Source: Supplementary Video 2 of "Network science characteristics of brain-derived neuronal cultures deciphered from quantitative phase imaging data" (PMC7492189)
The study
The authors film living rodent neurons in culture by label-free quantitative phase imaging (spatial light interference microscopy, SLIM), trace cells and neurites by computer, and analyse the resulting networks. Rat cultures give networks of single neurons; mouse cultures give networks of neuronal clusters joined by neurites.

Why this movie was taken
The caption gives only its number. From the frames it appears to be the mouse cluster culture (B6/J neurons, low density, 65 cells per mm², on poly-D-lysine glass, imaged from three days in vitro), untreated; this is an inference. One panel. No fluorescent label is described, so the magenta, white and green are probably added by image processing; their meaning is not stated. The tracing method picks out clusters and neurites and counts round objects under 800 pixels as debris, but whether the colours follow this is unsure. Network snapshots in the paper are at 0, 7 and 14 h; the movie's own timing and scale are not given, and many frames are repeats.

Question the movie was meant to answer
How do the neuronal clusters and the neurites between them behave over time?

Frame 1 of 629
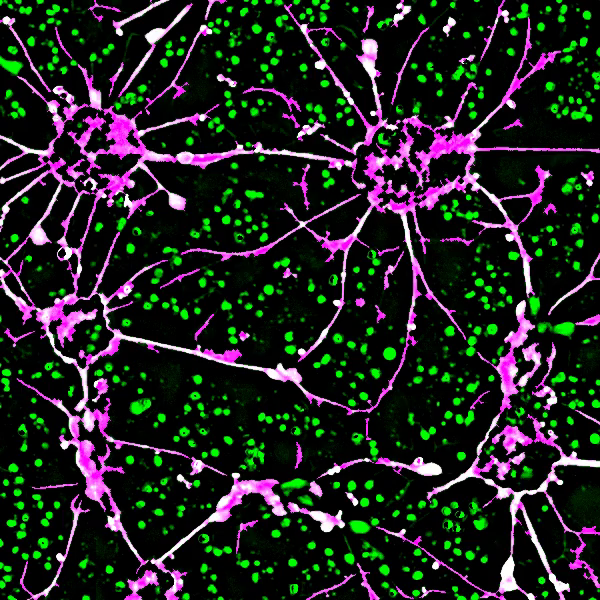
Neurons dissociated from mouse brain are organising themselves into a network of cell clusters joined by neurites. In such cultures, cell bodies gather when they adhere to one another more strongly than to the coated glass. Growth cones advance by actin assembly and microtubule invasion, neurites that meet can bundle, and actomyosin tension can straighten the bundles and draw clusters together. The movie can test whether clusters move or merge, and which links persist, thicken or are lost. The contrast is label-free and reflects optical path length, so it follows dry mass rather than any one protein.

The network is already well developed. Two large, rounded clusters send neurites out in all directions and share a thick, nearly straight connection, probably a bundle under tension. Other links bend widely, suggesting slack or attachment to the substrate along their length. Smaller and elongated clusters form further nodes, and small swellings on stalks at the cluster edges are probably single somata joining or leaving. The clusters' hollow look probably comes from image processing, not empty centres. Many thin neurites end freely, though some gaps may be tracing failures. The scattered round bodies off the network are probably debris or dead-cell remnants. One frame cannot show which links are growing or retracting.

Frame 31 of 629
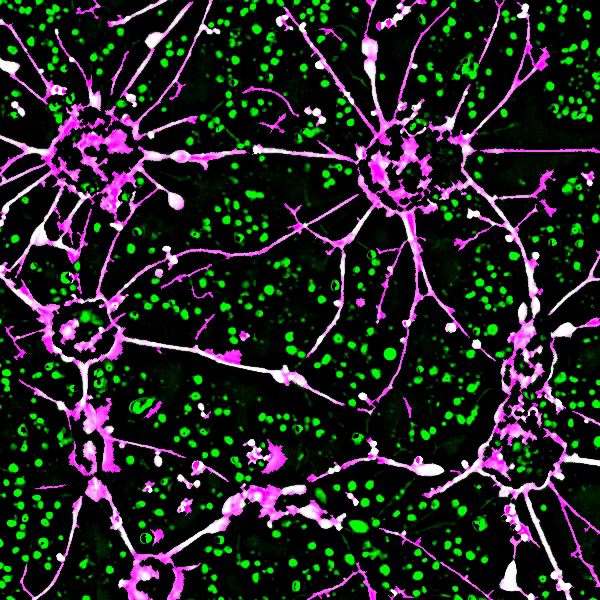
The neuron clusters are compacting and drawing toward their neighbours while the network's main links hold. On the right side of the field, the elongated cluster and the rounded one below it already touched along one side but had a loose gap between them. Their outlines are now nearly continuous, which looks like an early merger. The lowest cluster has moved slightly toward the network, and the curved chain of cells linked to it has flattened and sits closer to it. The round bodies off the network stay fixed, so these are real movements rather than field drift. Actomyosin tension along the neurites, together with cell-cell adhesion, probably does the pulling, though active soma migration could contribute.

The thick link between the two large clusters persists, but those two clusters hardly moved, so it is not yet clear whether it carries load. Several side twigs appear or vanish, but the tracing is too patchy to call this growth or loss. A few elongated bodies switch to the network's display class without moving much, so some off-network bodies are probably somata rather than debris.

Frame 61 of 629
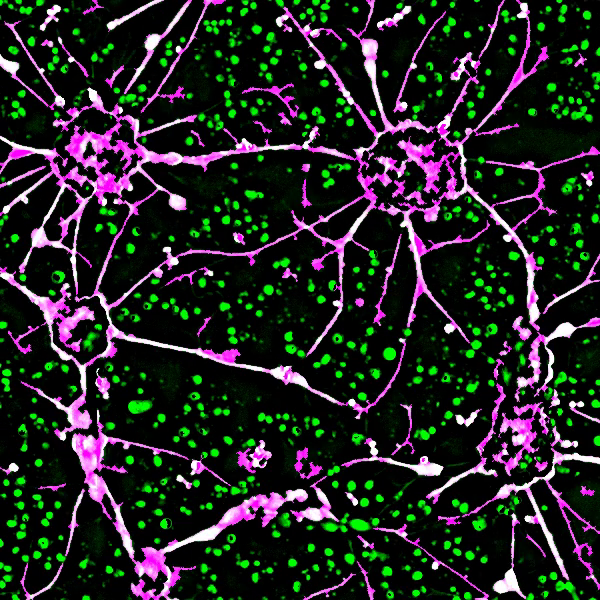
The neurons are still pulling together, and the loose chains between clusters are now tightening. Below the left-hand middle cluster, cells that were spread around gaps have packed into a dense spindle in line with their neurites. The curved chain leading to the lowest cluster has straightened further, and that cluster looks smaller and has moved a little further into the network. The middle cluster has narrowed, and its outline now has corners where thick links leave. That shape suggests pulling at the attachment points, probably from actomyosin tension in the bundles, while cell-cell adhesion holds the gathered cells together.

On the right, the lower cluster has moved toward the elongated one and they now share an almost continuous outline, which strengthens the reading of a merger. The main links between clusters persist. The dead-straight line that ran outward from the upper right cluster is gone and a bent, branched neurite is traced there instead. That line was level with a sharp cut through the upper left cluster, so it was probably an image seam, and its loss does not show neurite remodelling.

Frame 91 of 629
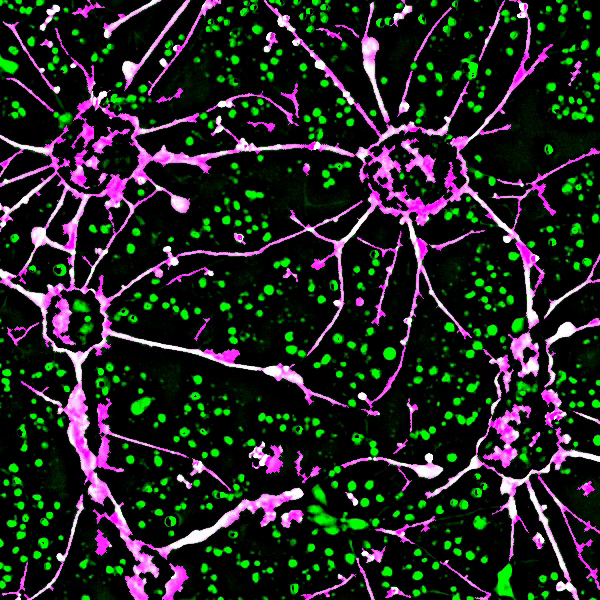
The neurons are still gathering into fewer, tighter groups, and one cell now appears to travel along a link. Above the upper left cluster, a swelling has moved down its neurite toward that cluster, while similar swellings on other stalks stayed put. This is probably a single soma being pulled in or actively translocating, as migrating neurons do along fibres elsewhere, so at least some swellings are likely recruits.

Below the left-hand middle cluster, separate clumps have joined into a continuous cord along the axis of their links, as the cluster shifted slightly upward and outward. Tension along the chain, with adhesion between neighbouring somata, would explain both. On the right, the merging clusters are now enclosed by an almost unbroken outline and their lower edge has risen, so their fusion is advancing.

The thick links persist. The long process from the upper left cluster mostly joins earlier fragments, so new outgrowth is not established.

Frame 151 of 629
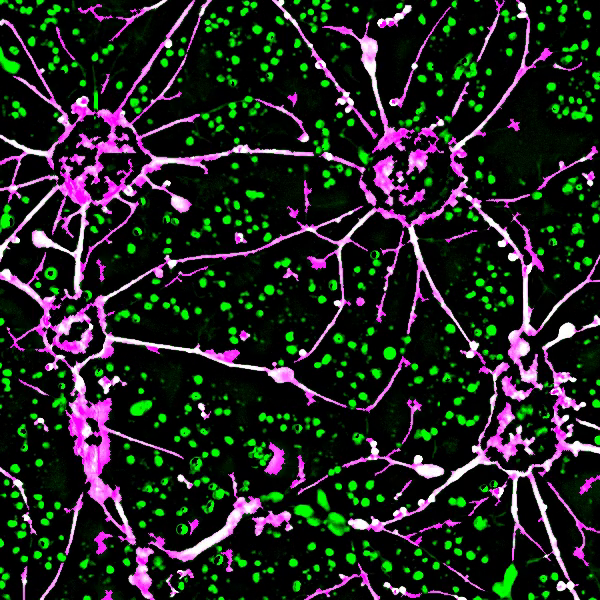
The neurons keep concentrating into compact groups joined by cleaner cables. Between the upper left cluster and the one below it, a thick, straight cable now stands out where thinner, irregular neurites ran, and the stalked soma beside it joins the cable by a side branch. Neurites probably zippered together by adhesion and tightened, though some may have retracted.

Below, the cord of cells has gathered into a broader spindle, leaving thin links at its ends. The lowest cluster has lost its rounded outline and become a narrow column of cells, so clusters can be taken apart here as well as built. The chain beside it has shortened, but it is curved again, so its earlier straightening was not steady. Either tension or active cell migration could have moved these cells.

The soma travelling toward the upper left cluster is gone from its stalk; it probably joined the cluster, but its arrival is not clear. Other stalked somata barely moved, so recruitment is selective. The merged right-hand pair remains together. Its lower left process now traces as a continuous link to cells below, which could be outgrowth or better tracing.

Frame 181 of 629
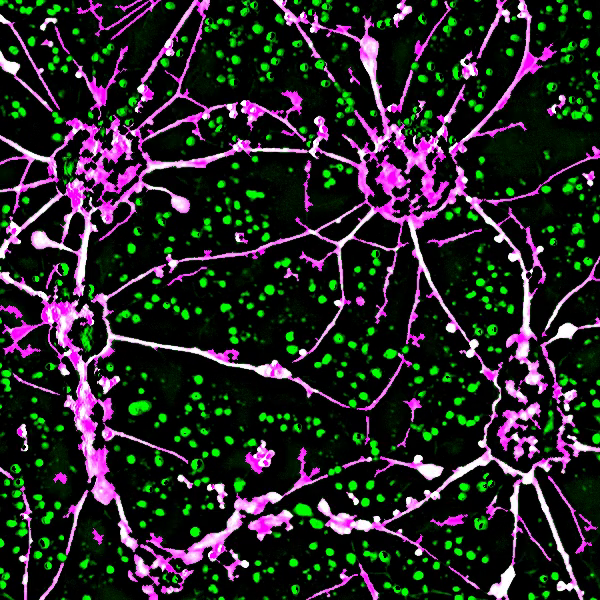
The neurons are stringing cells out along the links between clusters. Below the left-hand middle cluster, the broad spindle has narrowed into a longer cord that runs into the cluster. Tension along this axis would draw the cells out into a line, though cells crawling along shared neurites could do the same. The former lowest cluster has gone further the other way: its column has broken up into loose bodies below the bend of the lower chain.

The merged right-hand pair has narrowed slightly. Two processes that left its lower edge separately now meet at one point, consistent with zippering by adhesion. On the link leading from the left-hand middle cluster, a swelling, probably a soma, that had kept its place so far has shifted a short way toward that cluster, while the stalked somata stayed put; recruitment remains selective.

Along the bottom, elongated bodies between the curved chain and the right-hand pair now count as network. They were already there, so this supports their being somata but does not establish new growth. Likewise, the closed gap in the link between the large clusters probably reflects better tracing.

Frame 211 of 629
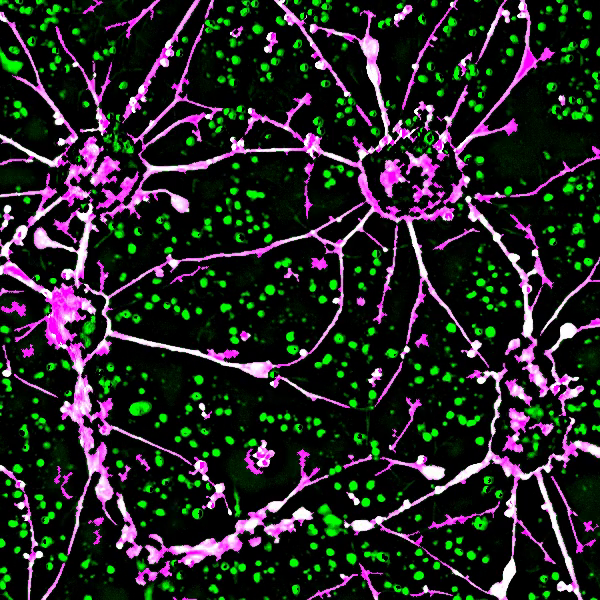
The neurons are packing the lower chain into a single cable of cells. The cells hanging below its bend have been drawn up into line, and a clump that lay beside it has joined, leaving a straighter, denser cord. Tension along shared neurites plus adhesion between somata would do this, though the cells could also be crawling along one another. The cord below the left-hand middle cluster has also thinned.

The soma on the link leaving that cluster has again shifted a little toward it, and a curved neurite from the upper right cluster now meets it. Repeated movement the same way favours sustained pulling or active migration. On the upper right cluster's stalk, the soma has gained a second bulge toward the cluster, possibly the start of translocation.

The two processes below the merged right-hand pair leave separately again, so their earlier meeting was not stable zippering. The main links persist.

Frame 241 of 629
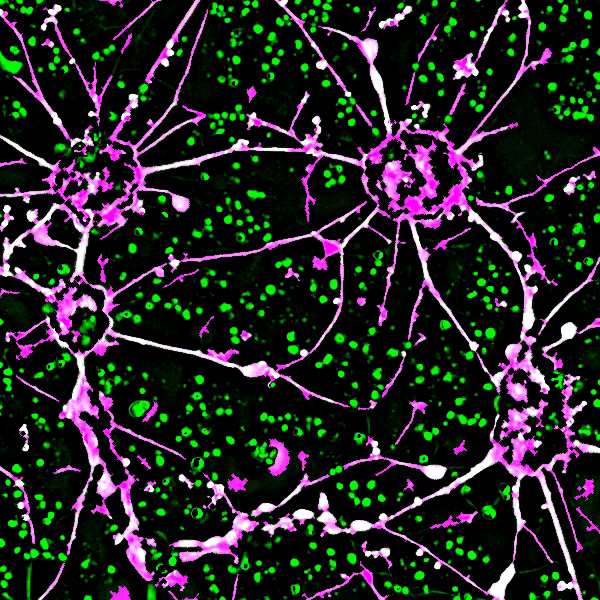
The neurons are now sorting into rounder clusters and thinner links. The left-hand middle cluster has rounded up, and the cells that filled the start of the cord below it are gone, leaving a thin neck between cluster and cord. Those cells may have gone either way; adhesion and cortical tension would favour such compaction. The two left clusters' facing edges are closer and their cable is shorter, consistent with pulling along it.

On the upper right cluster's stalk, the second bulge has lengthened and moved toward the cluster while the first stayed put, supporting soma translocation. The soma beside the upper left cluster has not moved, but its arched stalk has straightened, probably as slack was taken up.

The lower chain has thinned into spaced cells and now traces through to the merged right-hand pair, though the bridging clump was already there. It has a gap near its bend, and the cord above splits into two strands, so the earlier packing into one cable did not last.

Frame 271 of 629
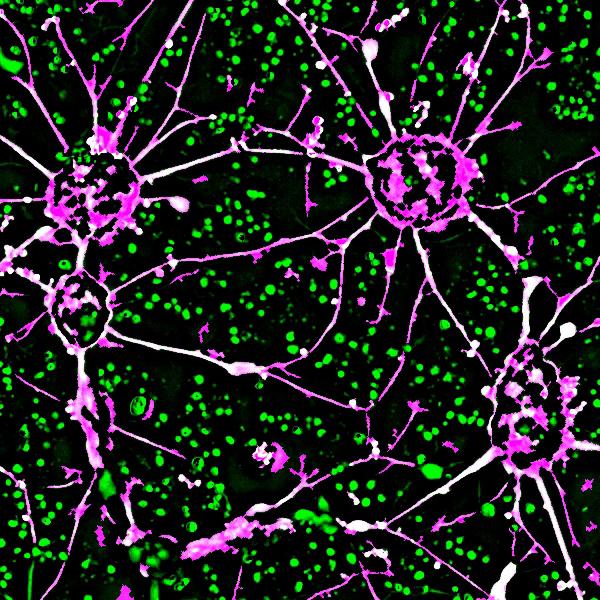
The network is drawing together on both sides. The two left clusters are approaching: the upper one has shifted toward its neighbour, which has moved slightly the other way, and their cable has shortened while staying straight and thick. The stalked soma beside the upper cluster held its place, so the cluster itself moved. Pulling along the cable by actomyosin is the likely cause. The soma that joined the cable by a side branch now sits against the upper cluster's underside, largely because the cluster came to it.

On the right, the upper right cluster has shifted toward the right-hand pair and the bowed link between them is shorter and straighter, so it is probably under tension too. A short gap at its bend is probably a tracing break.

Single somata also keep travelling. The one on the left-hand middle cluster's link has moved further toward it, and the second bulge on the upper right stalk has nearly reached its cluster. Motion along taut neurites fits active translocation, but pulling remains possible.

Part of the lower chain has repacked into a dense spindle. Several neighbouring cells left the network class yet remain in place, so those gaps are not cell loss. The chain's link to the right-hand pair shows a gap, but its ends have not recoiled, making a tracing break more likely than rupture.

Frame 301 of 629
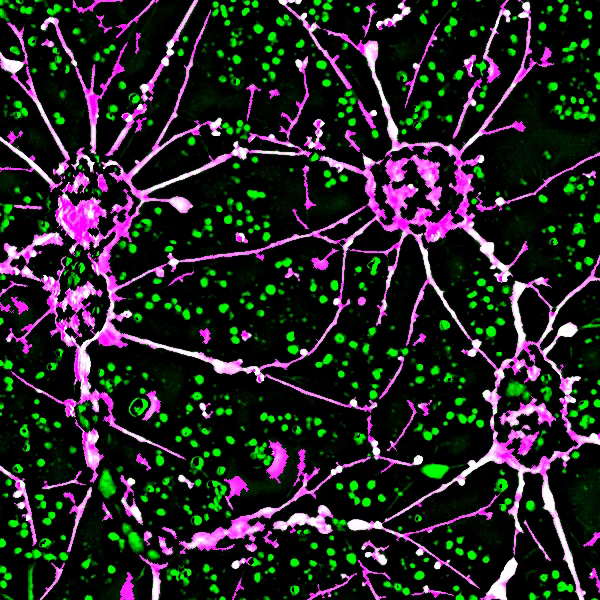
The two left clusters have met and are beginning to merge. The cable between them has shortened to nothing, and a continuous band of cells along one flank now joins their outlines. The upper cluster moved down while the lower one stretched up to meet it, with its far end nearly in place. The stalked soma beside them held still, so this is not field drift. Actomyosin pulling probably brought them together, and cell-cell adhesion would now hold the contact. Whether their cells are mixing cannot be seen. The upper cluster's outer neurites stayed attached and now reach further to its displaced edge, so they probably stretched or lengthened under tow.

The upper right cluster has moved about a tenth of its own diameter toward the right-hand pair, and the link between them has shortened and lost more of its bow, as tension along it would cause. A small break remains at its bend, but the link traced continuously before, so this is more likely a tracing gap than two processes making a new contact. The second bulge on the upper right stalk now lies at its cluster's edge, completing its approach, and the soma on the left-hand middle cluster's link again moved inward. The filled gap in the lower chain is cells already there rejoining the network class.

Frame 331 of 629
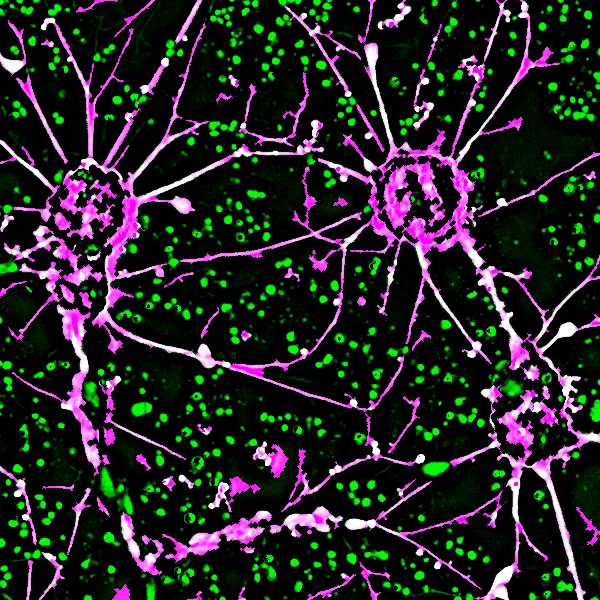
The two left clusters are fusing into one mass. The lower cluster's far end has been drawn up toward its partner, the upper cluster has moved less, and the shared flank has thickened into a continuous wall. Adhesion and cortical tension in the joined aggregate would shorten it this way. The neck below has lengthened as the cluster withdrew, and the cord beneath has packed into a narrower line, consistent with towing.

On the right, the link between the upper right cluster and the merged pair traces without its break again and is now thick and nearly straight. The cluster has moved a similar step toward the pair, and the pair's near end has narrowed toward it. An old bowed connection being pulled straight as its ends approach explains this better than a new one.

The soma on the left cluster's link has made a larger inward step. That link now curves near the cluster, so active translocation looks more likely than pulling by a taut neurite. The bulge at the upper right cluster's edge is no longer distinct, and has probably been absorbed.

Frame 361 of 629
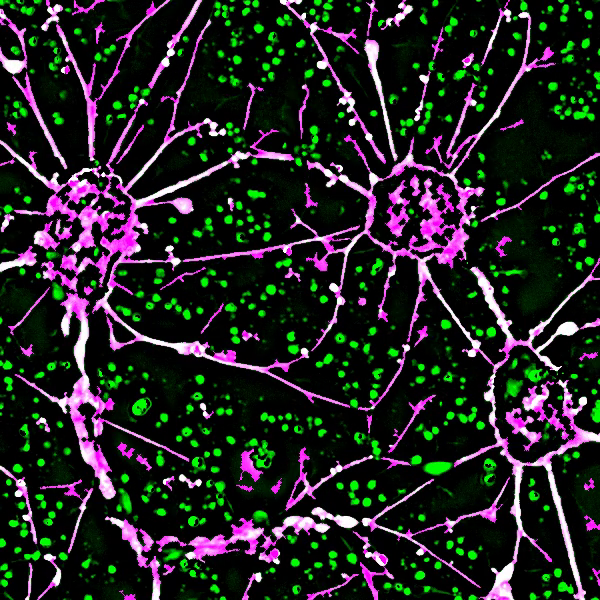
The upper right cluster is still moving toward the merged right-hand pair, by about a tenth of its diameter again. The stalked soma above it stayed put, so the whole cluster moved, and that soma's neurite now reaches further to the displaced edge. The link to the pair has shortened further and is now almost perfectly straight, consistent with actomyosin pulling along it, though other downward links may contribute. The gap at its upper end is probably a tracing break, since a cluster losing that pull would be expected to spring back rather than approach.

The two left clusters have fused into a single oval mass: the waist between them is gone and the lower end has been drawn further up. The right-hand pair has also rounded and gained a smoother outline. Adhesion and cortical tension would round up both.

The soma on the left cluster's link has again moved inward, but the link now runs straighter, so towing is again a possible explanation. The lower chain's bend has been drawn inward, while its gap to the cord persists.

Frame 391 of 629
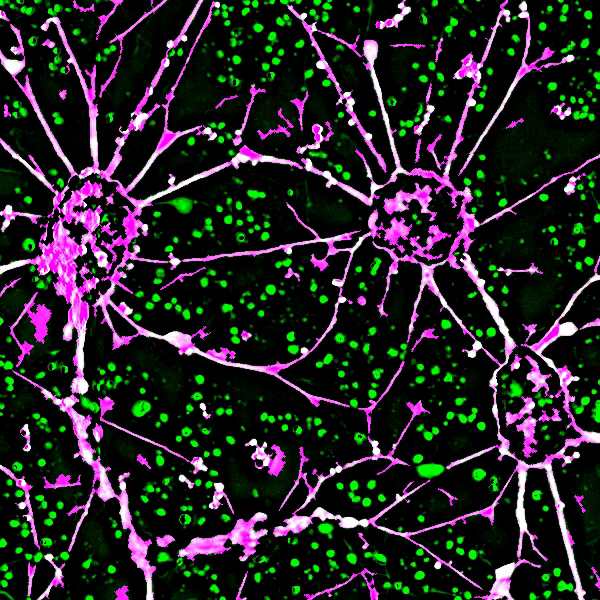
The cells below the fused left cluster are regrouping into a more direct cable. The cord that ended short of the lower chain now runs on into the branch heading down from the old bend, so the corner has been cut. Tension along the cord and branch would straighten the path this way. A cell already lying in the gap has been reclassified as network, which exaggerates the joining. The cross chain now stops short of this line and has a denser clump further along; it may have pulled away, but a tracing gap is possible.

The upper right cluster has crept further toward the right-hand pair, and their thick link now meets its edge, supporting the earlier reading of a tracing break. The soma on the left cluster's link again moved clearly inward, still without distinguishing towing from migration. A small body on the neck beside the fused cluster's base lies further out than before, so some cells may be leaving or being left behind as the cluster contracts. The base itself traces as denser, but the fill inside clusters changes from image to image, so this does not show that neck cells have joined it.

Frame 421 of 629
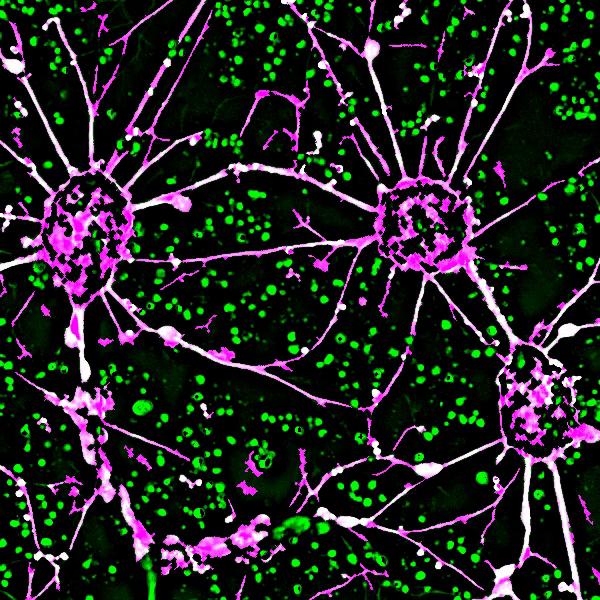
The fused left cluster is still compacting: the bulging flank where the two clusters joined has been absorbed into a smoother oval, as adhesion and cortical tension would produce. On the neck below, a bulb, probably a soma, has moved up toward the cluster, while a second swelling higher on the neck has slipped slightly away from it, so traffic there runs both ways.

The middle of the thick link between the large clusters has dropped clearly, after mostly holding its place while the clusters at its ends moved. A triangular cell body at the bend is no longer distinct. Together this suggests that an attachment to the glass there let go, which is a guess. The bow is only a little shallower, and the link reaches further as the upper right cluster moves toward the right-hand pair, so it has lengthened rather than simply been drawn tight. A tailed soma below the link now attaches beside it, mainly because the link came to it.

The right-hand pair has shortened and rounded. The soma on the left cluster's lower link moved inward again. An elongated body on the pair's lower left process now counts as network without moving, supporting its identity as a soma. The lower chain's new gaps contain cells still in place, so they are not losses.

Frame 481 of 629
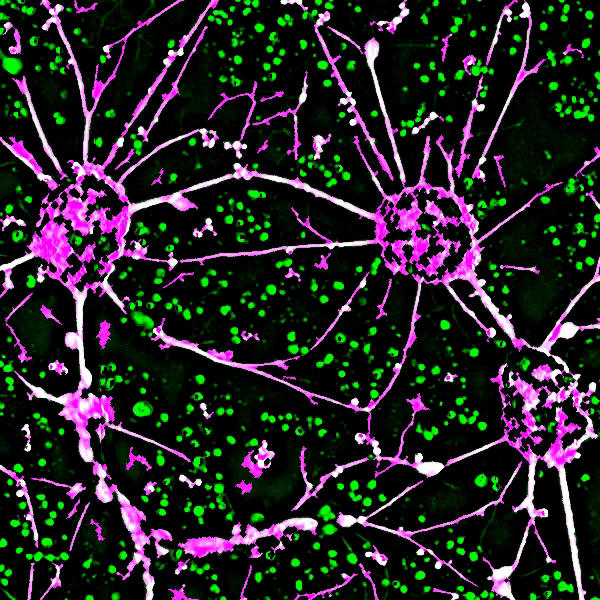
The neurons are still gathering into rounder clusters, with no sign that the main links are giving way. The fused left cluster has drawn its lower end up again and now bulges toward the thick link on its outer flank, so cells inside it are still rearranging under adhesion and tension. The neck somata did not follow and kept their places on the glass, so the lower one's earlier inward step was not continued.

By contrast, the soma on the left cluster's lower link first lengthened along it, then moved clearly inward. That shape change favours active translocation, though towing could also stretch it. It now falls outside the network class, so the gap there is a tracing break.

The right-hand pair has taken a body attached to its outer edge into its outline. The lower chain's ragged clumps have smoothed into a slimmer cord, although its apparent extension is partly cells already there rejoining the class. The link between the large clusters has flattened slightly, consistent with continued tension.

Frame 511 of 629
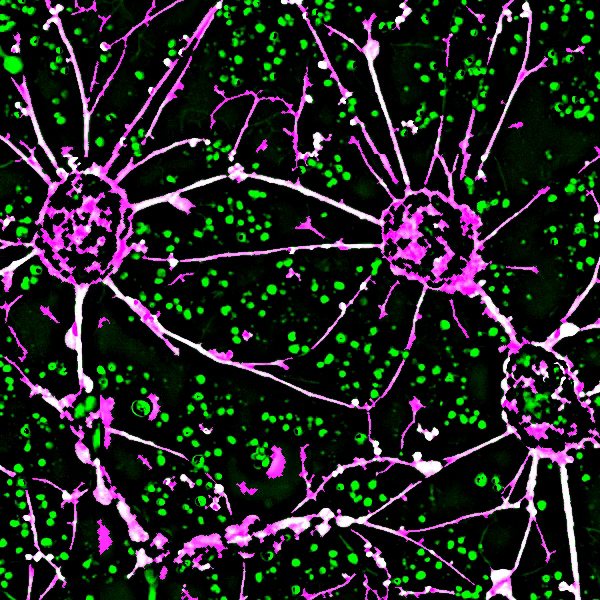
The upper right cluster is still being drawn toward the right-hand pair. It has shifted a little that way, the pair's near edge has moved up slightly, and their shared cable is shorter, while the stalked soma above held still. A thin process beside that cable is now only a short remnant; it may have zippered into the cable, retracted or dropped out of the trace. The arched link to the left cluster still reaches the displaced edge and keeps its bow, so it must have lengthened slightly to follow.

The fused left cluster has absorbed its outer bulge into a nearly round outline, consistent with adhesion and cortical tension. The soma on its lower link barely moved, so its inward travel has paused. That link is continuous again, confirming that its gap was a tracing break.

The lower neck soma has moved further from the cluster, another sign that traffic on the neck runs both ways. The cell group below it has partly left the network class, but bodies remain there, so this is not cell loss. The lower chain has become clumpy again.

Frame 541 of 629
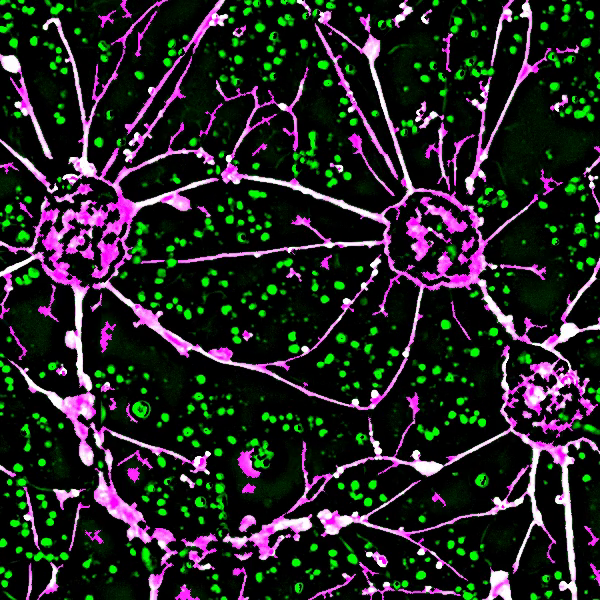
The clusters are rounding up rather than drawing closer. The upper right cluster has taken in the bulge of cells at the base of its cable, leaving a nearly circular outline and a thinner, cleaner cable to the right-hand pair. That pair's lower edge has risen again while its outgoing neurites stayed attached. Adhesion and cortical tension would do both, and the gap between these clusters has not clearly narrowed, so their approach may be pausing.

On the fused left cluster's lower link, the spur that ran beside the travelling soma now lies against the link, making a thicker stretch. Zippering by adhesion is likely, though the spur may have retracted into a soma there. The leading soma has hardly moved, so its pause continues.

At the lower bend, separate clumps have packed into a broader cord that nearly reaches the cross chain again, so the earlier separation there was not lasting. The cell group above rejoined the network class in place, and the neck somata held still.

